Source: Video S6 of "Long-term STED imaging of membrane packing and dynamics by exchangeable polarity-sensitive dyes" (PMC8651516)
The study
The authors test NR4A, a Nile red-based membrane dye that binds and leaves membranes and whose emission colour depends on lipid packing, for STED super-resolution imaging of model and live-cell membranes.

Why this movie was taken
It applies the dye to a cell-free system. A submicrometre vesicle (POPC:cholesterol 2:1) is filmed with a supported lipid bilayer (DOPC:DOPE:DOPS 4:3:3); both carry NR4A. Calcium chloride (10 mM) is added during acquisition in these experiments to induce membrane fusion; whether its addition falls within this clip is not stated. The view is a 3D-STED xz (side) section at room temperature. Top: colour-coded GP, a ratio of two emission channels (higher GP means tighter packing); no colour key is visible in the frame supplied. Bottom: greyscale, probably fluorescence intensity. The clock is probably min:s. Scale bar probably 500 nm, as in the matching figure. The film opens with a title card.

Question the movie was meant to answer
Do the vesicle's shape and its lipid packing (GP) change over time at the bilayer, and if so, when and how?

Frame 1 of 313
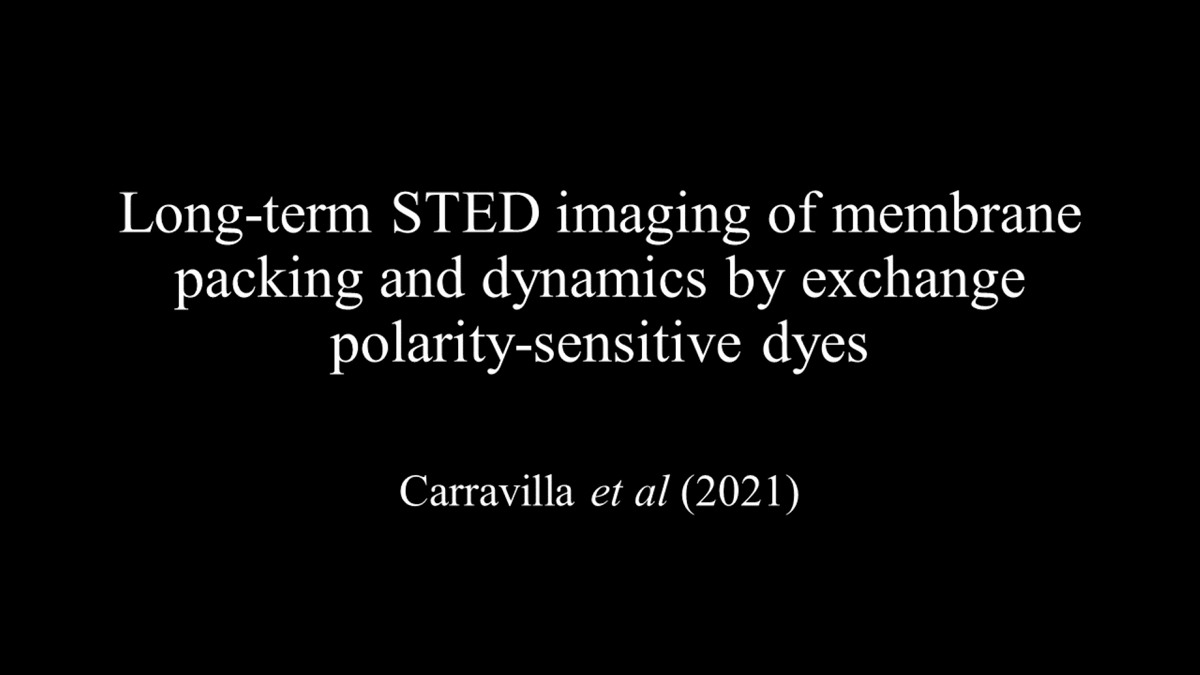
The system is two protein-free membranes meeting in water: a submicrometre vesicle of POPC and cholesterol, and a flat bilayer of DOPC, DOPE and DOPS on a solid support. Cholesterol orders the POPC chains, so the vesicle should be the more tightly packed membrane. The bilayer's doubly unsaturated lipids should pack loosely, giving NR4A a more polar, hydrated surrounding and a lower GP.

Hydration repulsion normally keeps such membranes apart. From other work, calcium binds the negatively charged headgroups of PS, dehydrates the surface and can draw membranes together, while the cone-shaped PE favours the strongly curved intermediates of fusion. Here only the bilayer carries PS, so calcium bridging to the neutral vesicle is probably weaker than between two PS membranes.

The experiment probes whether the vesicle stays round, flattens by adhesion, or merges. Lipid mixing should bring the two GP values together, and full fusion should also collapse the vesicle into the bilayer; rupture could remove the vesicle too. Because NR4A molecules keep exchanging with the solution, bleached dye is replaced and the membranes can be followed for longer.

The movie is still on its title card, so neither membrane is visible, and their starting shape, contact and packing remain unknown.

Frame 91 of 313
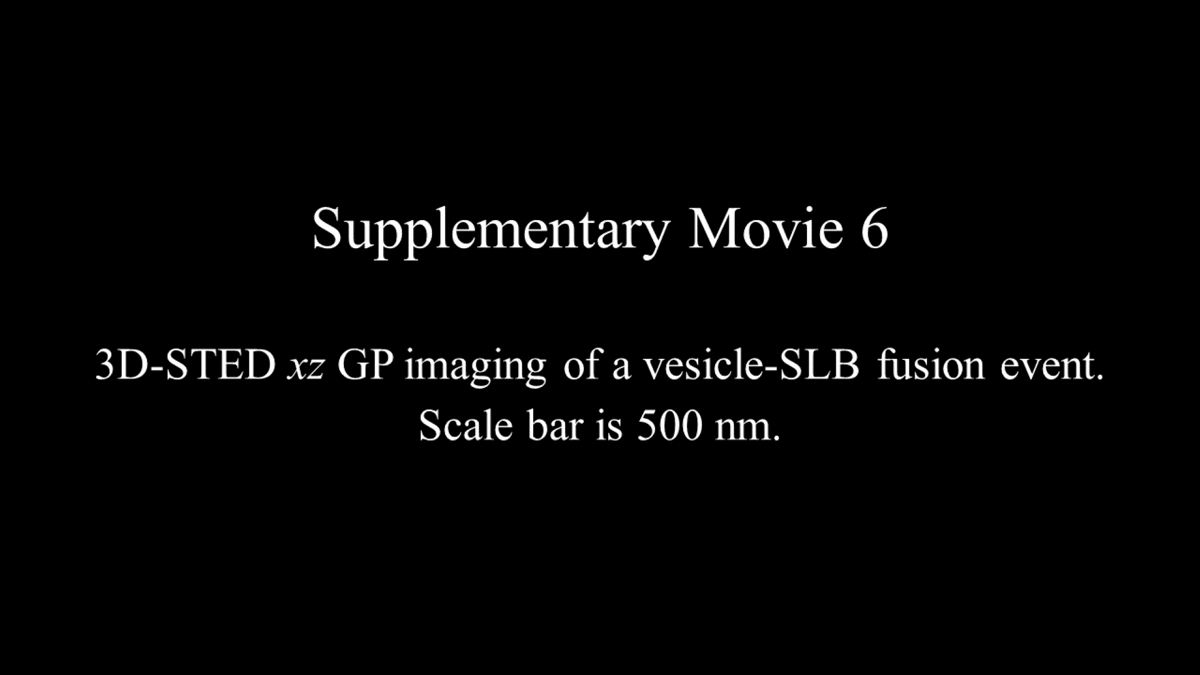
Neither membrane is visible yet, so this interval says nothing about the vesicle's shape, its contact with the bilayer or its lipid packing. The second title card does settle two doubts: this is Supplementary Movie 6, and the scale bar is 500 nm.

The authors call what follows a vesicle–SLB fusion event, SLB being the supported lipid bilayer. That is their interpretation, still to be tested against the images. At this scale, the first steps of fusion would be hidden: a lipid stalk or a newly opened pore is only nanometres wide, well below STED resolution. Fusion would have to be inferred from its consequences, such as the vesicle's outline opening or sinking into the bilayer and its GP shifting as lipids mix. The side view suits this, because it shows the vesicle's height above the bilayer, but bursting or detachment could also remove the vesicle.

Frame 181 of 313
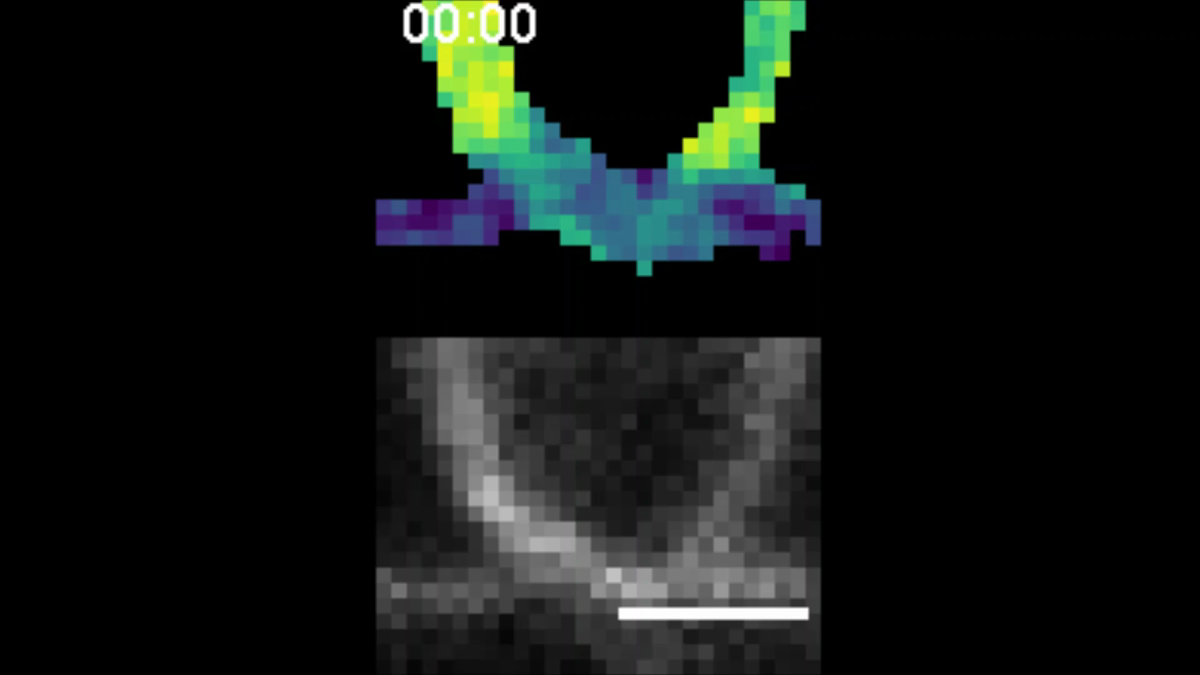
At the first time point, the vesicle already touches the bilayer, and the two membranes still differ in packing. The vesicle's side walls carry the high-GP end of the scale (assuming the usual colour order), as expected for cholesterol-ordered POPC, while the bilayer on either side has low GP, fitting its loosely packed unsaturated lipids. The vesicle, roughly 0.9 µm across where its walls leave the view, narrows to its base instead of spreading flat, so adhesion has probably not strongly deformed it.

Where they meet, GP is intermediate. The simplest explanation is that two membranes, nanometres apart, are averaged within one resolution spot; early lipid exchange or hemifusion would look the same. Intermediate values reach further up one wall than the other, a weak hint of mixing that one noisy frame cannot establish. The membrane still spans the base beneath a dark lumen, giving no sign of a wide fusion opening. This is the baseline for later change.

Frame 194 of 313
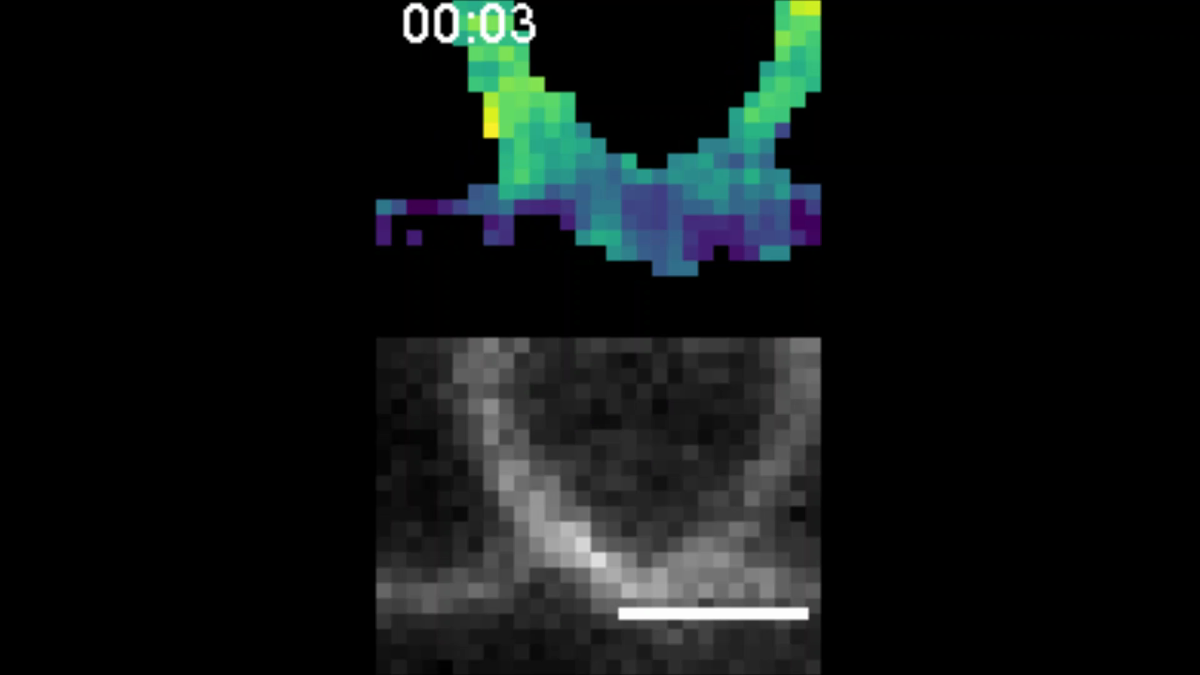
The vesicle stays docked and closed for these three seconds, but its walls may have begun to lose their tight packing. For the first three time points, the walls above the contact hold steady, about four-fifths of the way up the GP scale. At 3 s both are lower, at roughly 0.7, a drop larger than the scatter between the earlier time points. The bilayer's GP does not change. Cholesterol loss or lipid mixing through a hemifusion contact, in which only the facing leaflets merge, would do this without opening the lumen. In the authors' companion recording of a giant vesicle, GP likewise falls while the base is still closed. One time point cannot yet establish a trend.

The contact remains narrow, so fusion has not progressed in shape. Both walls and the contact point move the same way by about 0.1 µm, almost all in the last second, so the vesicle is displaced as a whole rather than spreading. It may be rolling or sliding on a fluid contact, but because the bilayer has no landmarks, sideways drift of the sample would look the same. The bilayer's gaps in the GP map probably reflect too little signal, since its fluorescence there is still continuous.

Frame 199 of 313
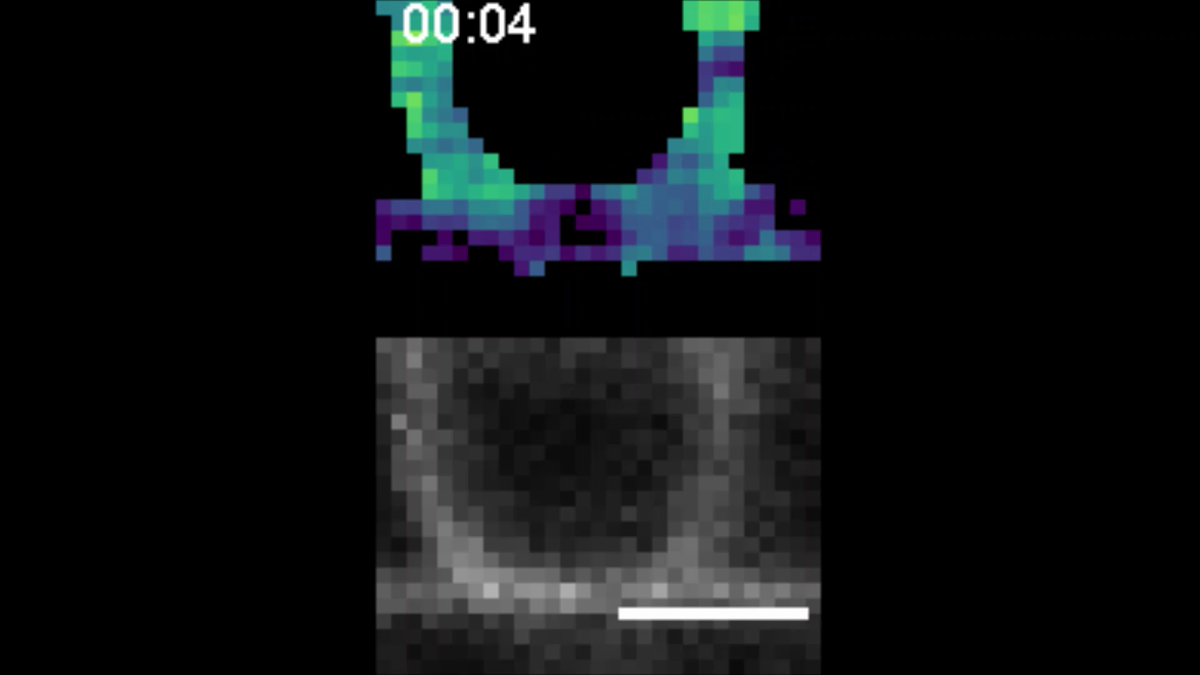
Within about one second, the docked vesicle changes from a narrow contact to a broad, flat base while its walls lose much of their tight packing. Its V-shaped lower walls have become steeper and meet the bilayer roughly 0.5–0.6 µm apart. Wall GP high above the base falls from about 0.7 to 0.5 of the scale, continuing the drop at 3 s, and the walls also dim by about a fifth. The neighbouring bilayer keeps its brightness, so bleaching is unlikely to explain this; the dye is probably reporting less ordered lipid. In the companion giant-vesicle recording, walls also dim as their GP falls.

Losing order and gaining contact together fit hemifusion, in which the vesicle's outer leaflet and cholesterol exchange with the bilayer while its lumen stays closed. Stronger adhesion, perhaps calcium-assisted, would flatten the base too, but would not by itself lower GP far up the walls. Parts of the base have bilayer-like low GP, and its middle is no brighter than the bilayer alongside, which also favours merger over two stacked membranes, though the GP there is patchy and noisy.

Both walls also shifted about 0.2 µm the same way, so movement during the scan could have distorted the outline. They remain more tightly packed than the bilayer, so mixing is incomplete, and the vesicle has not collapsed.

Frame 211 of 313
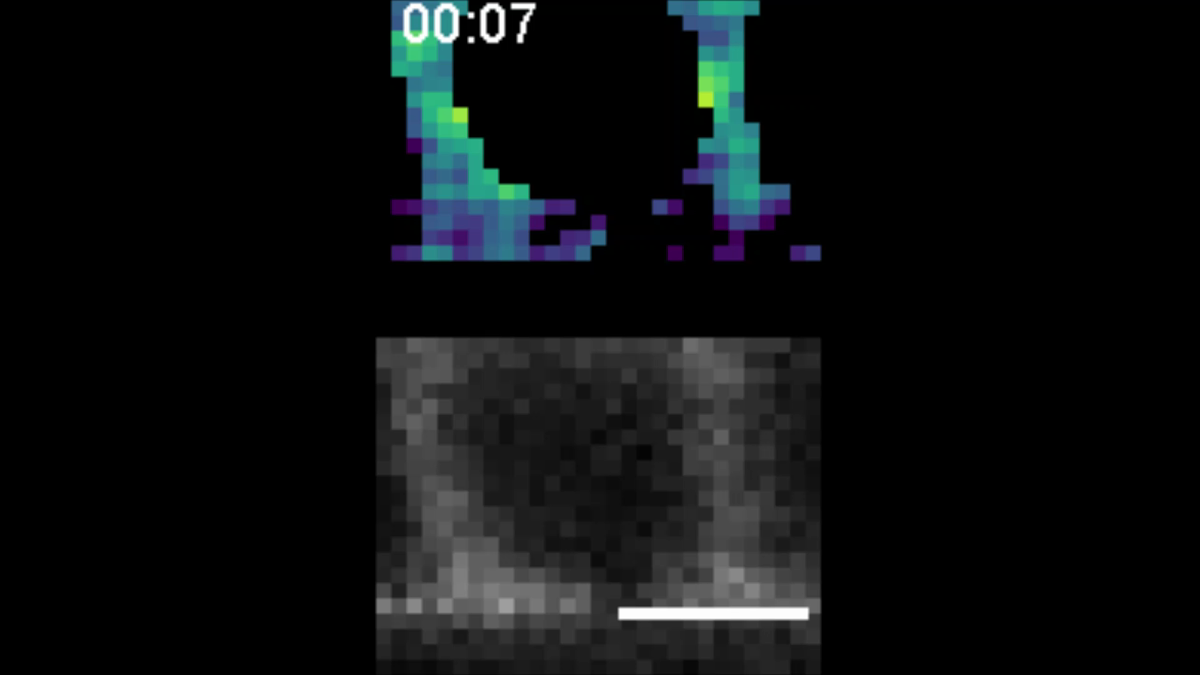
The vesicle's base is opening onto the support, which favours merger over the flattened-adhesion alternative. At 5 s the membrane across the base has already thinned at one spot, to about half the brightness of the base on either side. At 6 s a dark break separates the feet of the two walls, and by 7 s the feet have splayed and the break is roughly 0.2–0.3 µm wide in fluorescence. Full fusion would give this omega shape: the walls run into the bilayer, no membrane lies beneath the lumen, and the lumen joins the thin water layer over the support. A rupture or hole in the contact zone could look similar, and the scale bar hides part of the bilayer there. The order of events favours fusion: wall GP had dropped before the break appeared. In the companion giant-vesicle recording, too, the vesicle matches the bilayer's GP while still closed, and its base opens only later, as expected if hemifusion precedes the pore.

The walls remain upright, so opening has not yet brought collapse; slow drainage into the narrow water layer may be holding them. Their GP varies between about 0.45 and 0.6 of the scale from one second to the next, below the starting level of 0.8 and still above the bilayer's.

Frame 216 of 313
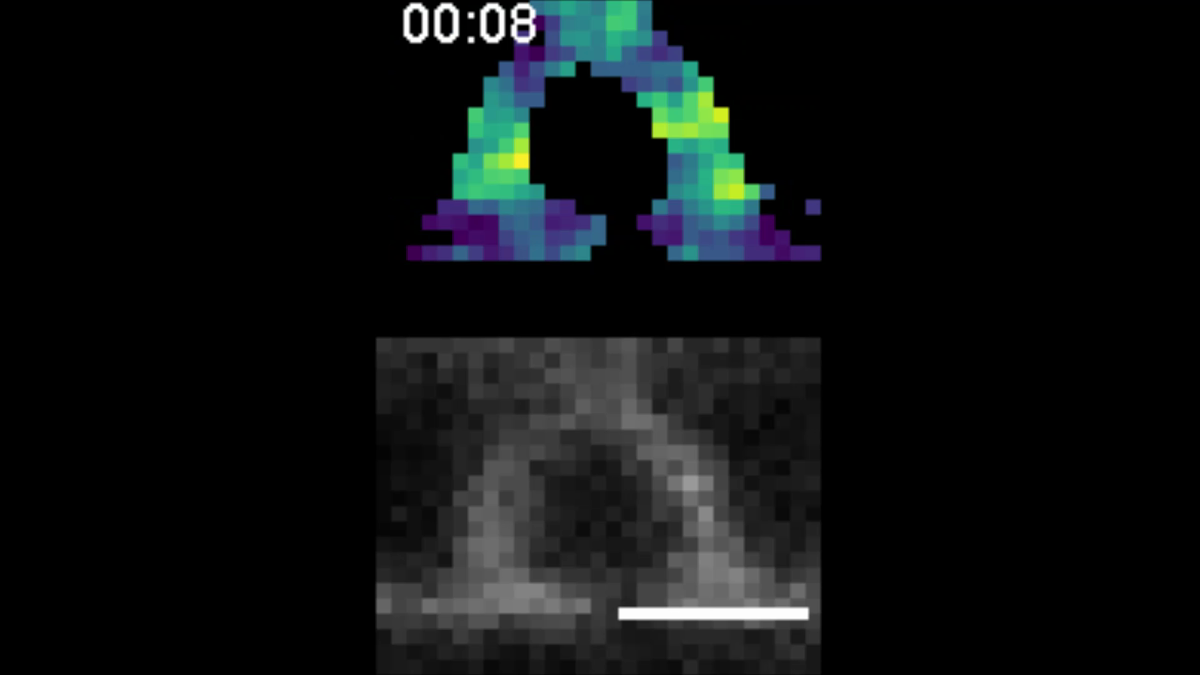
The vesicle has begun to collapse: between 7 and 8 s its walls, about 0.8 µm apart near the top of the view, lean together and close into a dome about 0.5 µm high. The feet stay roughly 0.6 µm apart, with a dark break between them. Water could be leaving the lumen through this opening while wall lipids flow into the bilayer, but a move out of the section plane would also make the dome look smaller. A fainter band continues above the apex; it could be excess vesicle membrane, a neck, or a neighbouring membrane.

The lower walls carry patches of high GP, but the upper dome is nearer half-scale, and the walls overall have not regained the level of the closed vesicle. The earlier loss of packing has therefore not reversed, although single time points scatter widely.

Low GP reaches only the feet. Lipids diffuse at about 2–3 µm² per second in a fluid supported bilayer (PMC4704007), fast enough to cross half a micrometre in well under a second, so freely mixing membranes should soon even out. Restricted connection could keep the contrast, but so could an effect of the support or of membrane orientation on the dye: in the companion 3D-STED recording, domes joined to a bilayer read higher GP than the flat membrane for tens of seconds.

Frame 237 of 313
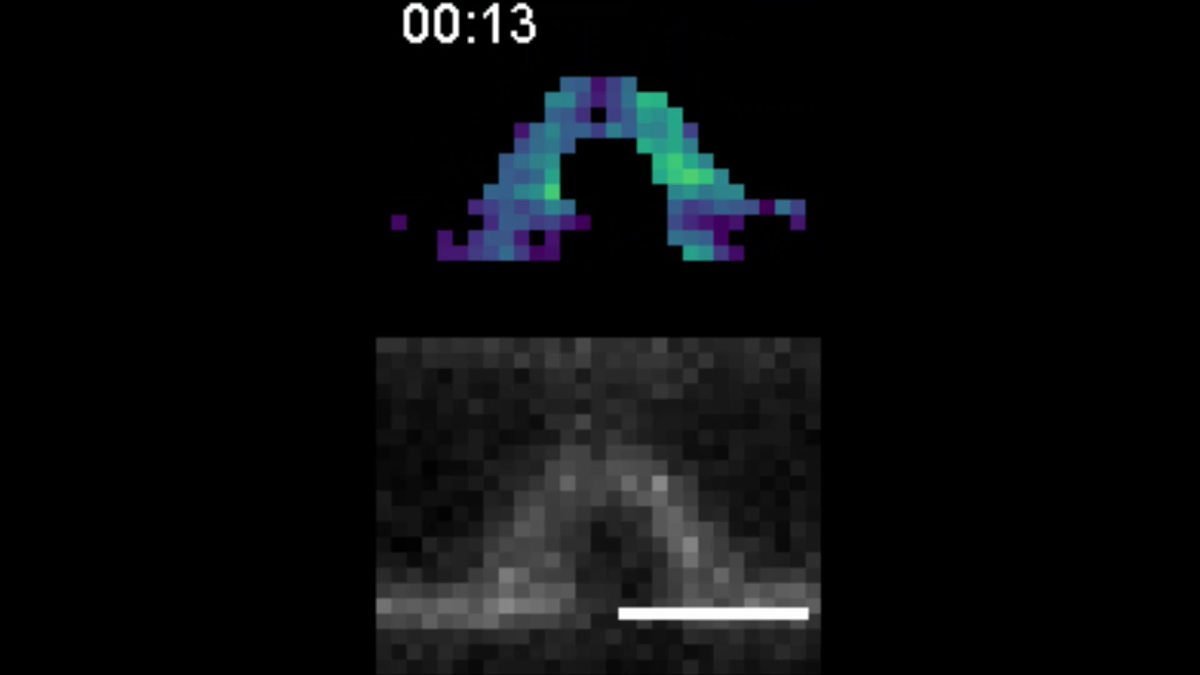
The vesicle collapses in steps rather than steadily: the dome holds at about 0.5 µm high from 8 to 12 s, then drops to roughly 0.35 µm by 13 s. Its lumen shrinks with it, while the feet draw in only slightly. Sinking toward the bilayer is therefore more likely than simple movement out of the section plane, though a small sideways shift could contribute. The break between the feet persists at roughly 0.2 µm, strengthening the case for an open base. Water probably drains slowly into the thin layer over the support while wall lipids spread into the bilayer.

The walls now show mostly intermediate GP, lower overall than at 8 s despite isolated high patches. Over the same seconds they keep dimming while the flat bilayer holds its brightness, so bleaching is again an unlikely cause. This fits continuing cholesterol loss and lipid mixing, but incomplete mixing, or an orientation effect, leaves one wall reading tighter than the other and both above the bilayer.

The faint band above the apex weakens as the dome drops, so part of it probably belonged to the vesicle. A weak haze remains there; the companion recording shows a similar haze above bare bilayer, so it need not be membrane.

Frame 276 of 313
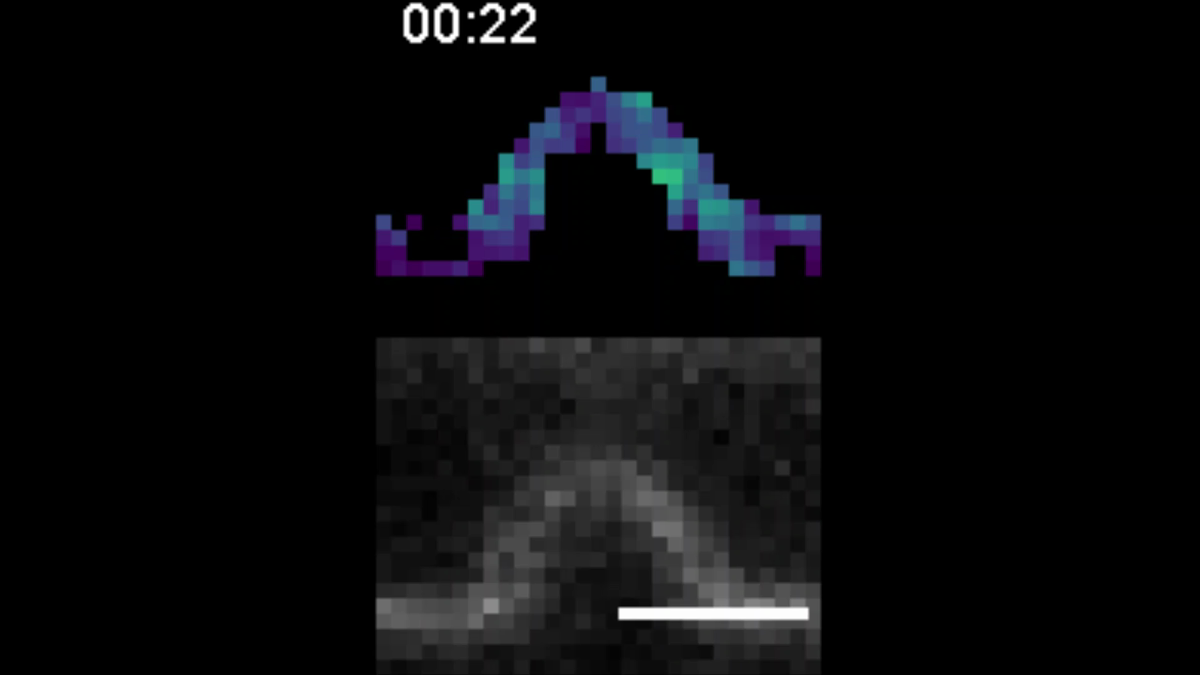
The merged base widens slightly while the dome stops sinking, so the vesicle turns from an arch into a bell-shaped bulge that appears continuous with the bilayer. The dome stays about 0.35 µm high from 13 to 22 s. The break between its feet grows from roughly 0.2 to 0.3 µm by 16 s, and then holds. Widening the opening eases the sharp bend where the walls meet the bilayer, which probably helps drive it. This supports full fusion over two intact, pressed-together membranes, though a contact-zone rupture could leave the same outline. The bulge may persist because excess membrane spreads slowly against the support and water drains slowly.

The walls go on losing packing until about 16 s, when their GP settles near 0.3 of the scale, down from about 0.44 at 13 s and about 0.8 in the closed vesicle. After that it fluctuates without falling further, so lipid exchange and shape change level off together. The sloping walls still read above the bilayer, which sits near 0.1, while the apex is usually lower than the walls. Freely mixing lipids should have evened out by now, so restricted exchange, or an effect of the support, membrane curvature or dye orientation on GP, may contribute. A similar step between domes and flat bilayer in the companion 3D-STED recording makes the second kind of explanation at least as likely.

